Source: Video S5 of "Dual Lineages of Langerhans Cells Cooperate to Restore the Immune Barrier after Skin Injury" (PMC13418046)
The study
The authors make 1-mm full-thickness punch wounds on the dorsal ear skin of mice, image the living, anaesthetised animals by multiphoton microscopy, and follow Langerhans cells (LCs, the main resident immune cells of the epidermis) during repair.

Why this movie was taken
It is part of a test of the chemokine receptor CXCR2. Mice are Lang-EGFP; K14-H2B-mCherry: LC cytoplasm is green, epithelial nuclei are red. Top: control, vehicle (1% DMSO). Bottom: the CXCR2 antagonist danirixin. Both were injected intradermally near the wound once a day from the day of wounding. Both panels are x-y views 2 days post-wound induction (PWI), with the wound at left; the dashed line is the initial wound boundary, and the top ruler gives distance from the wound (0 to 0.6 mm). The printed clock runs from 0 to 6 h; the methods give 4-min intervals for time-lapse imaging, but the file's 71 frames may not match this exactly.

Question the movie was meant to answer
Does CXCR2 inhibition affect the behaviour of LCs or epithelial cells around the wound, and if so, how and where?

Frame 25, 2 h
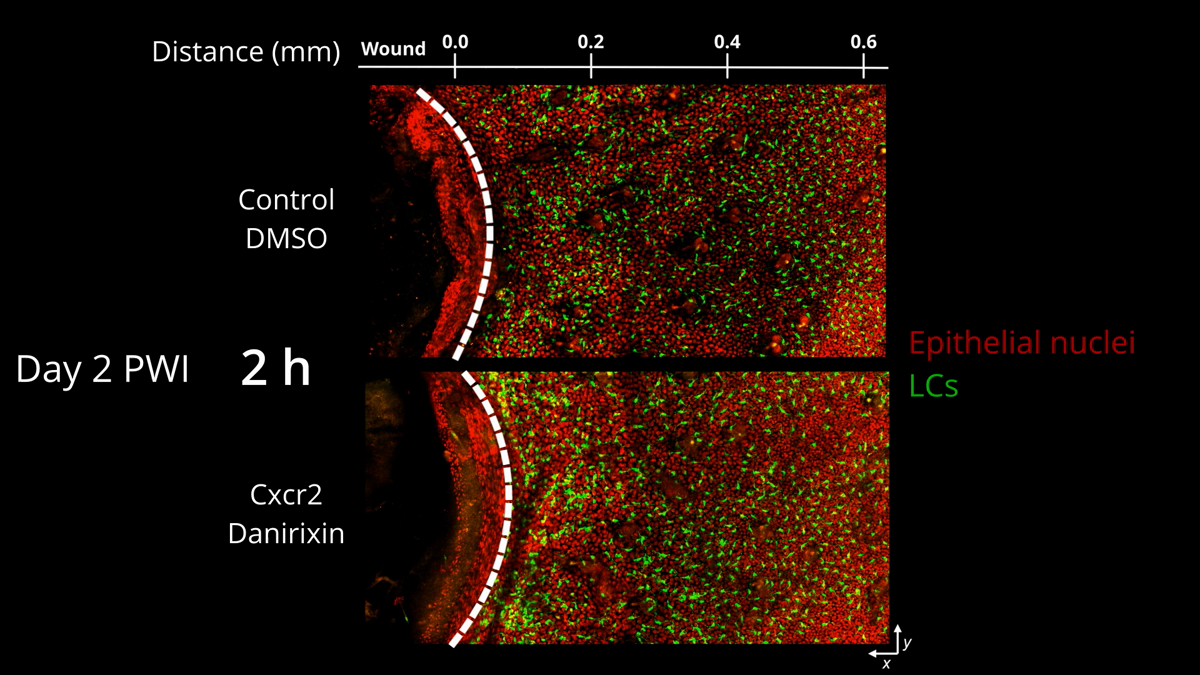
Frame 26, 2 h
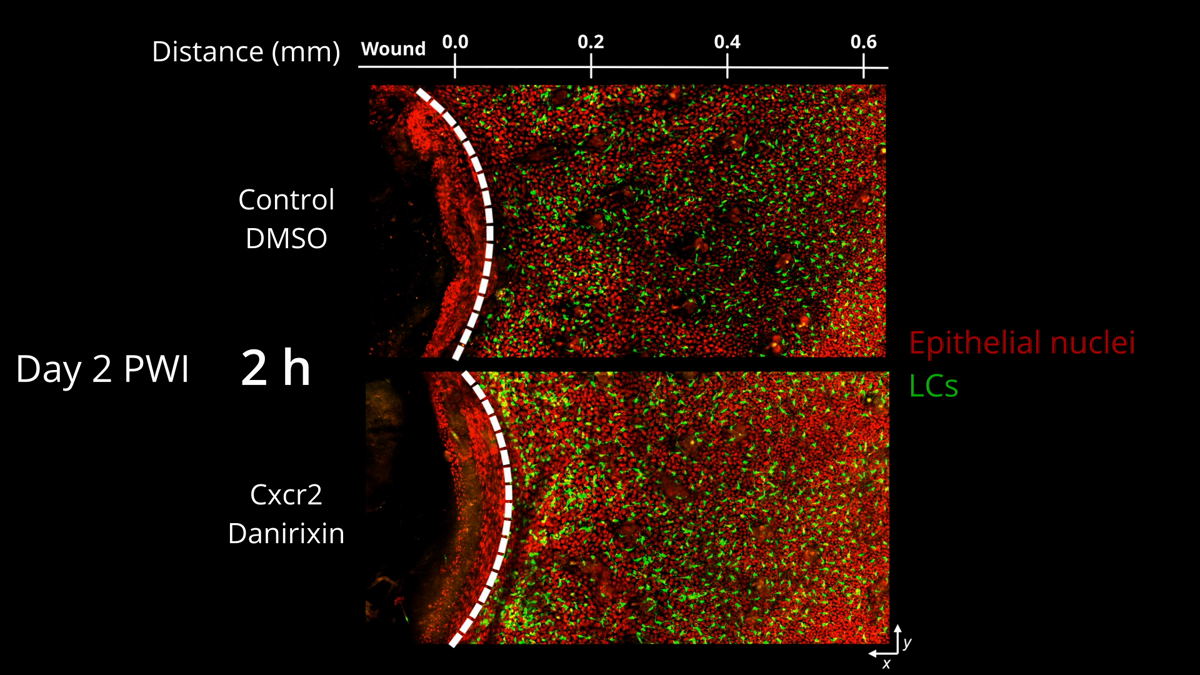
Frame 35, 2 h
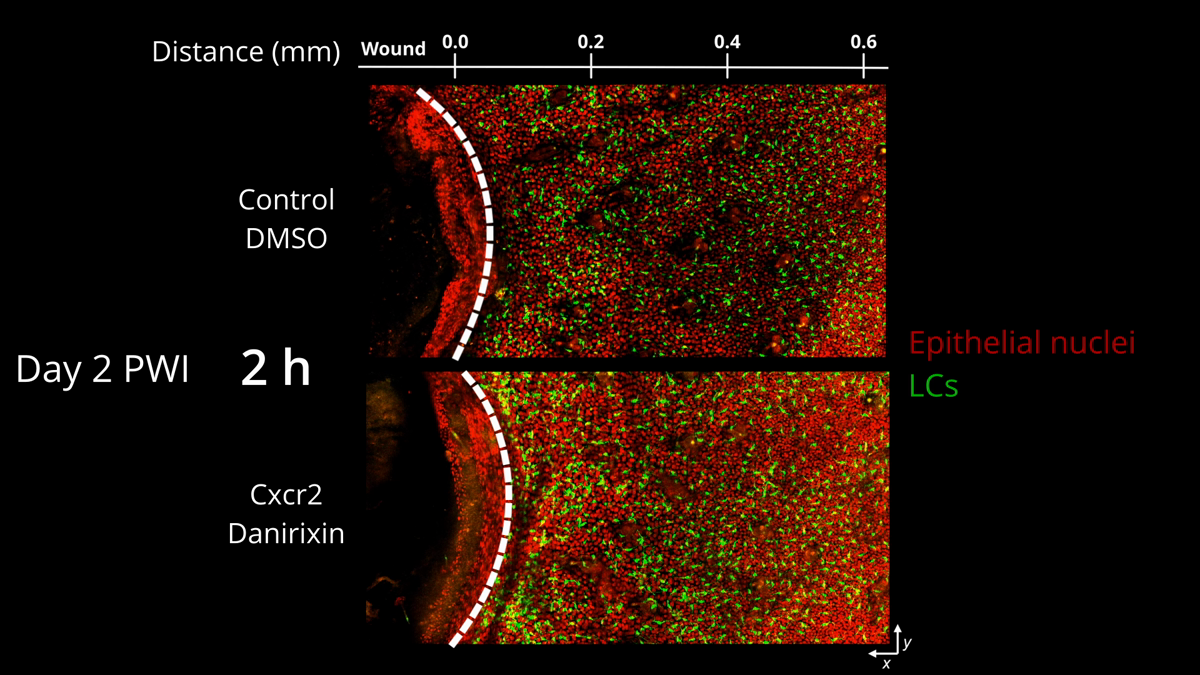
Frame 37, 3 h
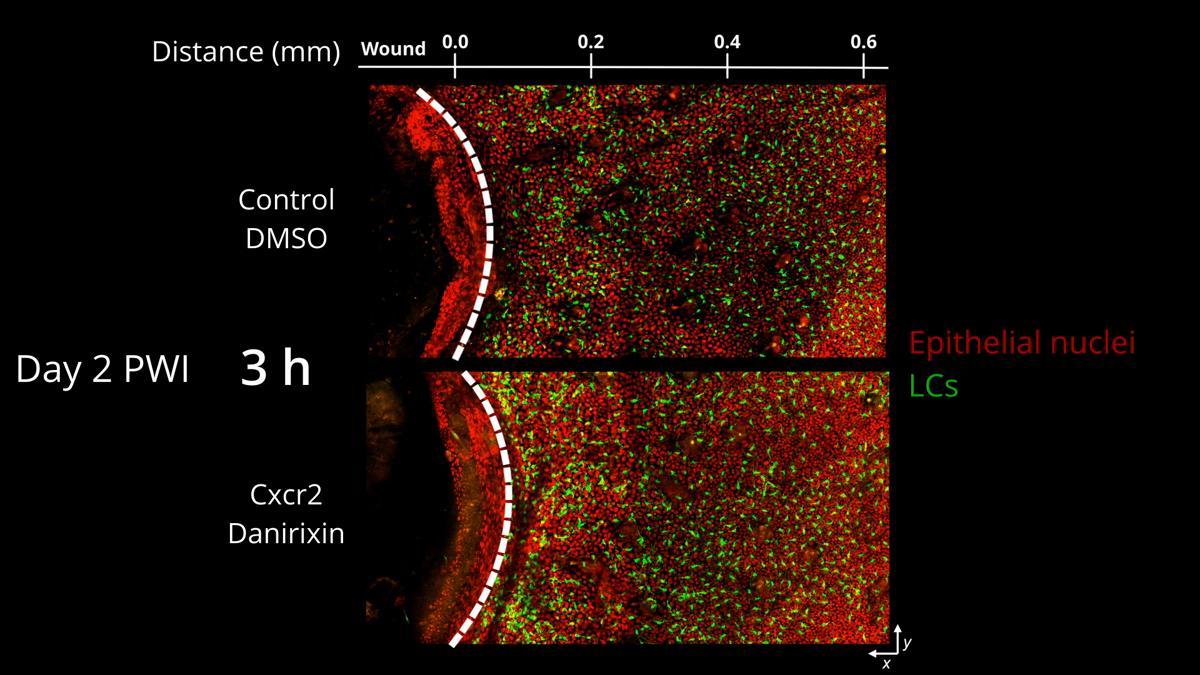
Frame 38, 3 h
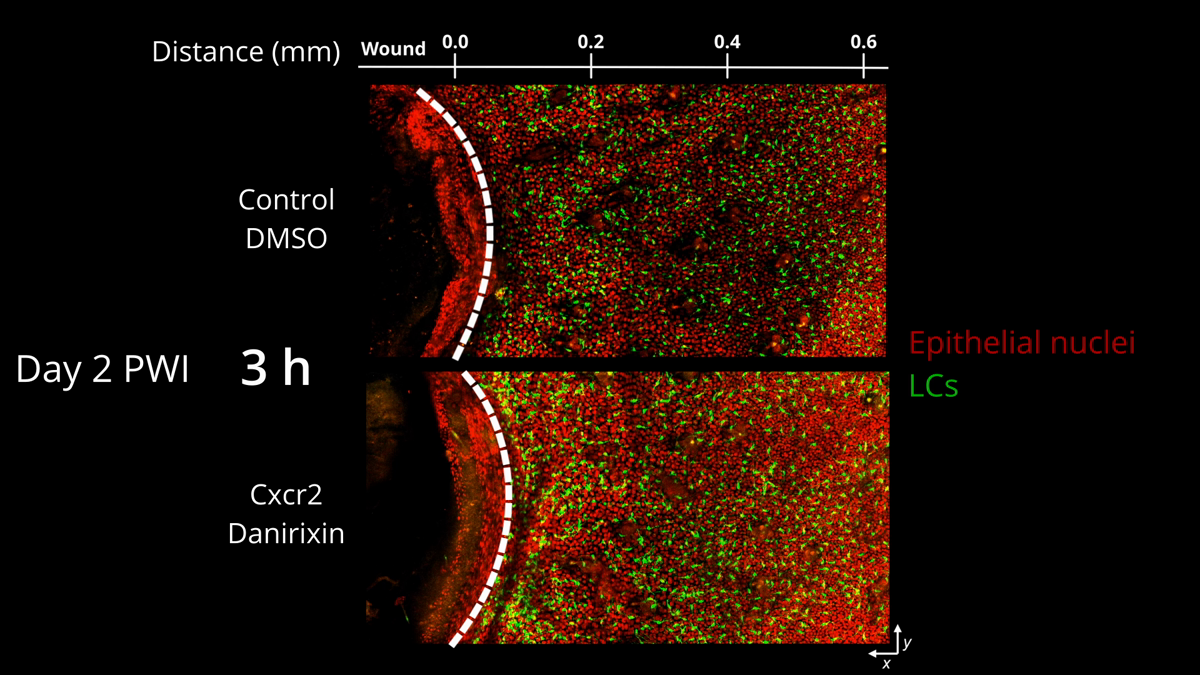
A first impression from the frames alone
LCs uncouple almost completely from keratinocytes once the treated sheet slows. Frames: by my notes control LCs cover about 10 of the 17 um travelled by neighbouring nuclei. Treated LCs cover about 3 to 4 of 9 um, and after about 2 h they show little or no net step while nuclei still creep about 1 um per hour. Both populations slow, but the LC share of the movement also seems lower with the drug. Inference: LCs may be dragged only when the sheet moves fast enough to overcome a second anchor (suprabasal cells, or dendrites held in junctions), or the treated LCs may lie in a different layer. A threshold for being carried would be a mechanical property of LCs in migrating epithelium that I do not know to have been described. The LC shifts are near the detection limit and there is one animal per condition.

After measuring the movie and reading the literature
Drug-treated Langerhans cells lag their moving skin sheet
In the one drug-treated wound shown, skin immune cells move toward the wound much less than the surrounding skin cells do; equally slow untreated skin in two other movies keeps most of its immune-cell movement, so slowness alone is not the reason, and the source paper already reports that the drug removes their movement toward the wound.

The first reader saw that Langerhans cells (LCs) in danirixin-treated skin fall further behind the keratinocyte sheet than control LCs, and suggested that a sheet must exceed some speed to drag them. The measurement stands in part, in one animal per panel; the mechanism does not.

Control LCs near the wound travel 8-12 um while nuclei travel 14-19 um. Treated LCs travel 3-5 um against 9-10 um beyond 0.15 mm, and known shifts are recovered in both channels. The treated sheet slows during the movie; the control sheet does not progressively slow. Treated LCs show no clear net step after 2 h below 0.2 mm, but still move at 0.4-0.6 um/h at 0.2-0.3 mm.

A threshold predicts that LCs are left behind wherever the sheet is slow. In the two other movies opened, untreated sheets at 0.15-0.8 um/h, as slow as the late treated sheet, keep an LC share of 0.73-1.01, and this movie's control share is flat from 0.8 to 5 um/h. Whether the drug lowers share at equal speed is less certain: per track the gap is clear in one of three speed bins (0.34 of 87 tracks against 0.69 of 53), and one bin has only three control tracks.

Treated LCs are not pinned more often: 25 of 201 are near-stationary, against 20 of 167 in control. What differs is direction: 74 of 201 move away from the wound against 12 of 167, with similar steps. Lagging behind nuclei is common in both (142 of 201, 109 of 167). Away-moving LCs are also frequent without drug in epithelial Rac1 loss (37 of 171), so this is not a signature of CXCR2 block, and some tracks are ambiguous.

The picture fits motile cells that have lost direction, which is the paper's own conclusion over three mice (Fig. 7 could only be read as legend and text). Cause is untested here. An animal, edge-geometry or layer difference is the main rival.

The paper does not give motion relative to local nuclei, and states that LC movement is independent of neighbours. In three of three untreated panels LCs follow local deviations of nuclei beyond shuffled controls, even excluding the nearest nuclei; bright/dim subsets pass 9 of 12 times, and epithelial Rac1 loss passes 0 of 2. Partial carriage is possible; shared obstacles, distortion and bleed remain.

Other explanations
1. Speed threshold for carriage (the finding's reading), about 5%. For: Theil-Sen intercepts of about +0.3 um/h in both main panels, which slope attenuation alone can make. Against: control share flat over 0.8-5 um/h (0.54, 0.59, 0.64, 0.62); S1 and S2-control sheets slower than much of the drug sheet keep 0.73-1.01; in danirixin the slowest bin has share 0.60 (CI 0.05-0.91), uninformative. The finding's first refuting condition (constant ratio across treatments) is not met exactly, since share varies among animals, but share does not fall with speed.

2. Animal, wound-geometry or depth difference, about 35%. For: one mouse per panel; dark fold with LC crowding at the treated edge; untreated animals also differ (control DMSO about 0.6, S2 control about 0.75, S1 about 0.9); away-moving LCs in Epi-Rac1 KO; rising red brightness, so projected layers may change. Against: deficit persists at 0.2-0.3 mm from the dashed line; the paper's 3-mouse result has the same direction. Depth cannot be tested in x-y.

3. Tracking, drift or colour-bleed artefact, about 5%. Against: two independent methods; synthetic shifts recovered; raw-green and tighter-linking variants agree. Pure-green danirixin subsets at 0.1-0.3 mm (n 15-24 per bin) disagree with each other: share 0.07 at 0.1-0.2 mm but 0.79 (raw green 0.62) at 0.2-0.3 mm.

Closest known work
Nearest: PMC13418046 (source, opened). Same movie and same central result: treated LCs stay mobile but fail to go toward the wound. Left as new: only the comparison with local nuclei (share, speed matching, time course) in one animal.

PMC12516128 (opened by passages): zebrafish LCs, microtubule disruption lowers directness toward wounds without changing closure. Same idea of lost direction with retained motility; different species and perturbation; no carriage measurement in those passages.

PMC13748888 (opened by passages): LC accumulation at 1-mm mouse ear wounds depends on C3; positions, not motion relative to keratinocytes, in those passages.

PMC7723264 (not opened; abstract opening): keratinocyte tracking in scratch wounds.

No paper on LC carriage by keratinocyte flow or a threshold appeared in 7 searches.

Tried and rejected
Threshold: share against nuclear speed in five panels; rejected. Pinning: stationary LC tracks 25 of 201 (drug) vs 20 of 167 (control) at 0.1-0.3 mm; rejected (an earlier ruler-based, long-track count gave 6-9% in danirixin at 0.1-0.3 mm and 3% in control). Drift: subtracted from the 0.48-0.6 mm zone. Bleed and mislinking: raw green and 3-px linking agree; pure-green subset inconclusive. Ruler misalignment: re-measured from the dashed line; deficit remains, though S1's dashed-line distances look uneven and are not relied on. Drug effect on local coupling: withdrawn, not separable from control. Checks returned nothing and were rerun.

